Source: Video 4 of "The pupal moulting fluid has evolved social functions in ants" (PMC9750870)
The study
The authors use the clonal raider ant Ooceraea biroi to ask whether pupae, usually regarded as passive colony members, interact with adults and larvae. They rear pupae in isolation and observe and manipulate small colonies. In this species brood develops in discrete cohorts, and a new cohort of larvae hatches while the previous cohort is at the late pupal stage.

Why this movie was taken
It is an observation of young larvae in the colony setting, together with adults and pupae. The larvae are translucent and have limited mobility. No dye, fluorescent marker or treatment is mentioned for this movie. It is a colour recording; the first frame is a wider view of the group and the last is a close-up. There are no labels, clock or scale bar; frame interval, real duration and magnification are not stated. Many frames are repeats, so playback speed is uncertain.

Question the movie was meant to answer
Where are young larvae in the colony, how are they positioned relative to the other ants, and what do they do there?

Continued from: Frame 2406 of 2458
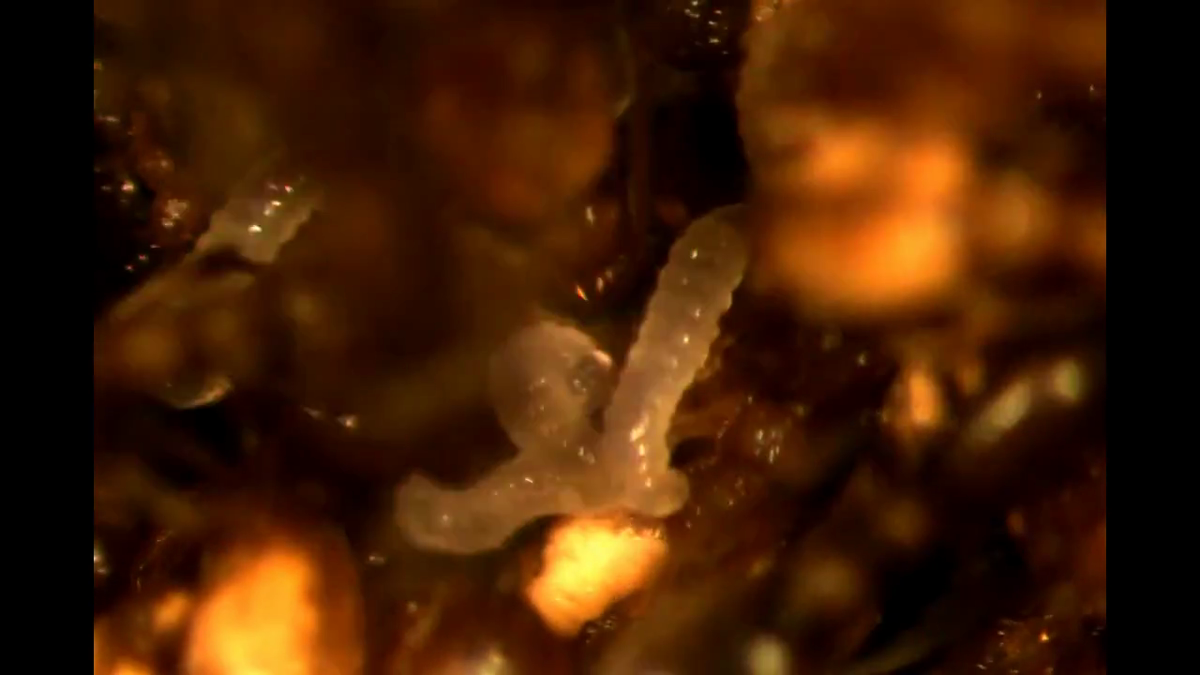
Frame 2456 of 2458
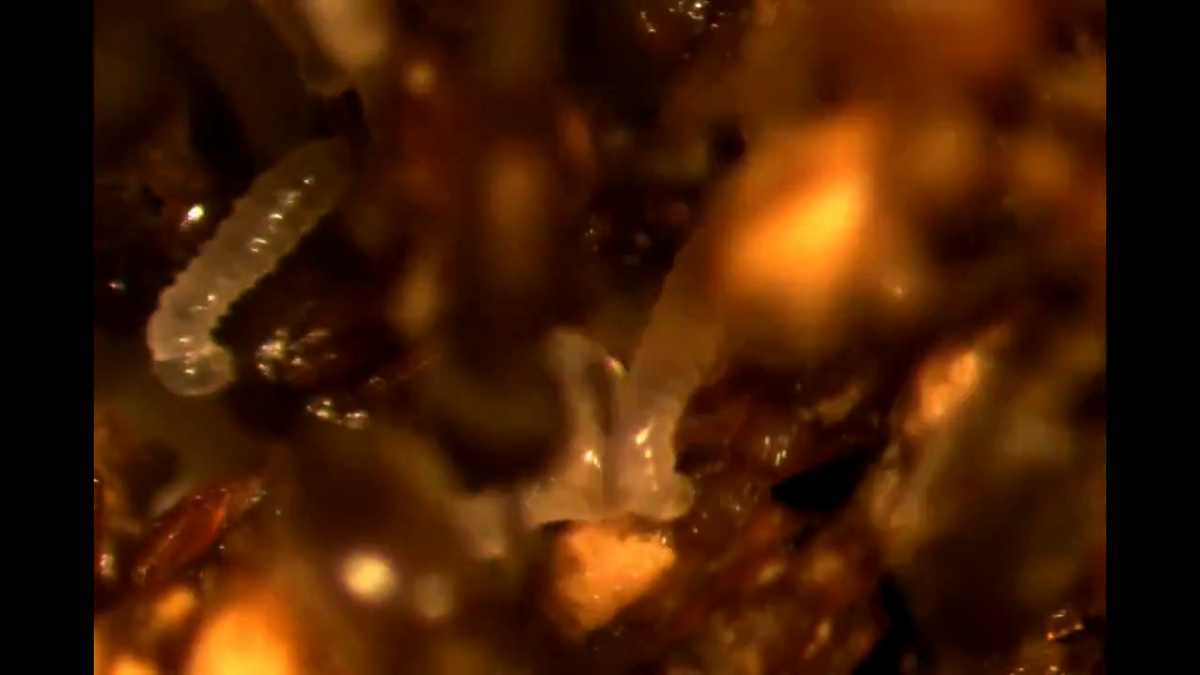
The siblings again keep their shared base as worker traffic passes, so their hold on one another or on a support looks robust. A slender appendage crosses the folded larva and the low larva's tip without dislodging either. The upright larva's blunt tip then stands clear beside a pupa-like brown body before workers cover it. Its earlier overlap with a brown edge was therefore probably a matter of depth, which weakens the case that it was touching a pupa, let alone feeding there.

The distant larva is briefly covered, then reappears in place with its trunk almost straight. The hooked upper part is no longer distinct, but the visible trunk reaches little farther than its former bend, so the hook may be shaded or tucked away rather than relaxed. A rounded, necked knob at the lower end stays bent toward the glistening surface. If that knob is the head, this end is the likelier feeding contact.

By the movie's end, young larvae have repeatedly stayed among pupae through adult disturbance, some with head-like ends against them. That placement would suit feeding from pupae, but fluid uptake is never resolved.

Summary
Clonal raider ants raise brood in step, so young larvae share the nest with late pupae while adults tend both. At frame 1, pale larvae lay scattered through a pile of tanned pupae, many draped along them. Through about frame 900, workers climbed, probed and reshuffled the pile. One larva lay loose on the floor until a worker reached it and probably carried it off (frame 861), but most draped larvae kept their places.

In close-up, one larva stayed rooted by one end while its head-like end swung between neighbouring bodies, folding repeatedly toward one pupa (frames 986–1251). Workers pushed another pupa in beside it for a time (frame 1266). Once that pupa was gone, the larva held a sustained hook in the opposite direction, over a different body (frame 1361). Another larva stayed hooked against one pupal gaster while other neighbours changed (about frames 1561–2006). Finally, three siblings kept a shared base beside a pale lump, and a larva near them lay with both ends bent in against a pupa (frames 2091–2456). Thus adults rearrange much of the brood, while larvae bend, probably by body-wall contraction, to use what is within reach. Real durations are unknown.

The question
The movie answers where clearly, how they are positioned largely, and what they do only partly. Young larvae sit inside the brood pile, many on or against pupae, under constant worker traffic (frames 1–906). Some rest against a gaster or folded appendages, and several bend a head-like end toward a pupa (frames 1031–1251, 1561–2006). Not all do: some lie straight, and the siblings share a base with each other.

The hooked postures suit feeding on fluid at the pupal surface, such as moulting fluid. In the study's companion recording, isolated pupae carry a clear droplet at the gaster tip and adults put their mouths there, so such fluid exists. No droplet is evident here, perhaps because adults keep removing it. Mouthparts, swallowing and fluid uptake by larvae are never resolved, so resting, searching or placement by adults remains possible.

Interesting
1. One larva's head-like end reached at least two neighbours from a fixed base, and later hooked the opposite way (frames 1146–1361). It may sample pupae by chemical or moisture cues. I am fairly sure of the swinging, unsure of choice. Test: offer washed, unwashed and fluid-coated pupae and score head contacts.

2. A hooked larva stayed on one gaster through worker contact and changing neighbours, its tapered rear without an obvious grip (about frames 1561–2006). Mouthparts, a sticky film or support beneath could hold it. I am confident it persisted, not how. Test: image the contact by electron microscopy, and measure detachment force on wet and dried pupae.

3. Three siblings kept a common base touching or beside a granular lump (frames 2231–2456). They may share solid food, or cling together so that workers handle them as a group. The clustering is clear; which ends are heads, and what the lump is, are not. Test: supply dyed food, check larval guts, and compare grouping with food absent.

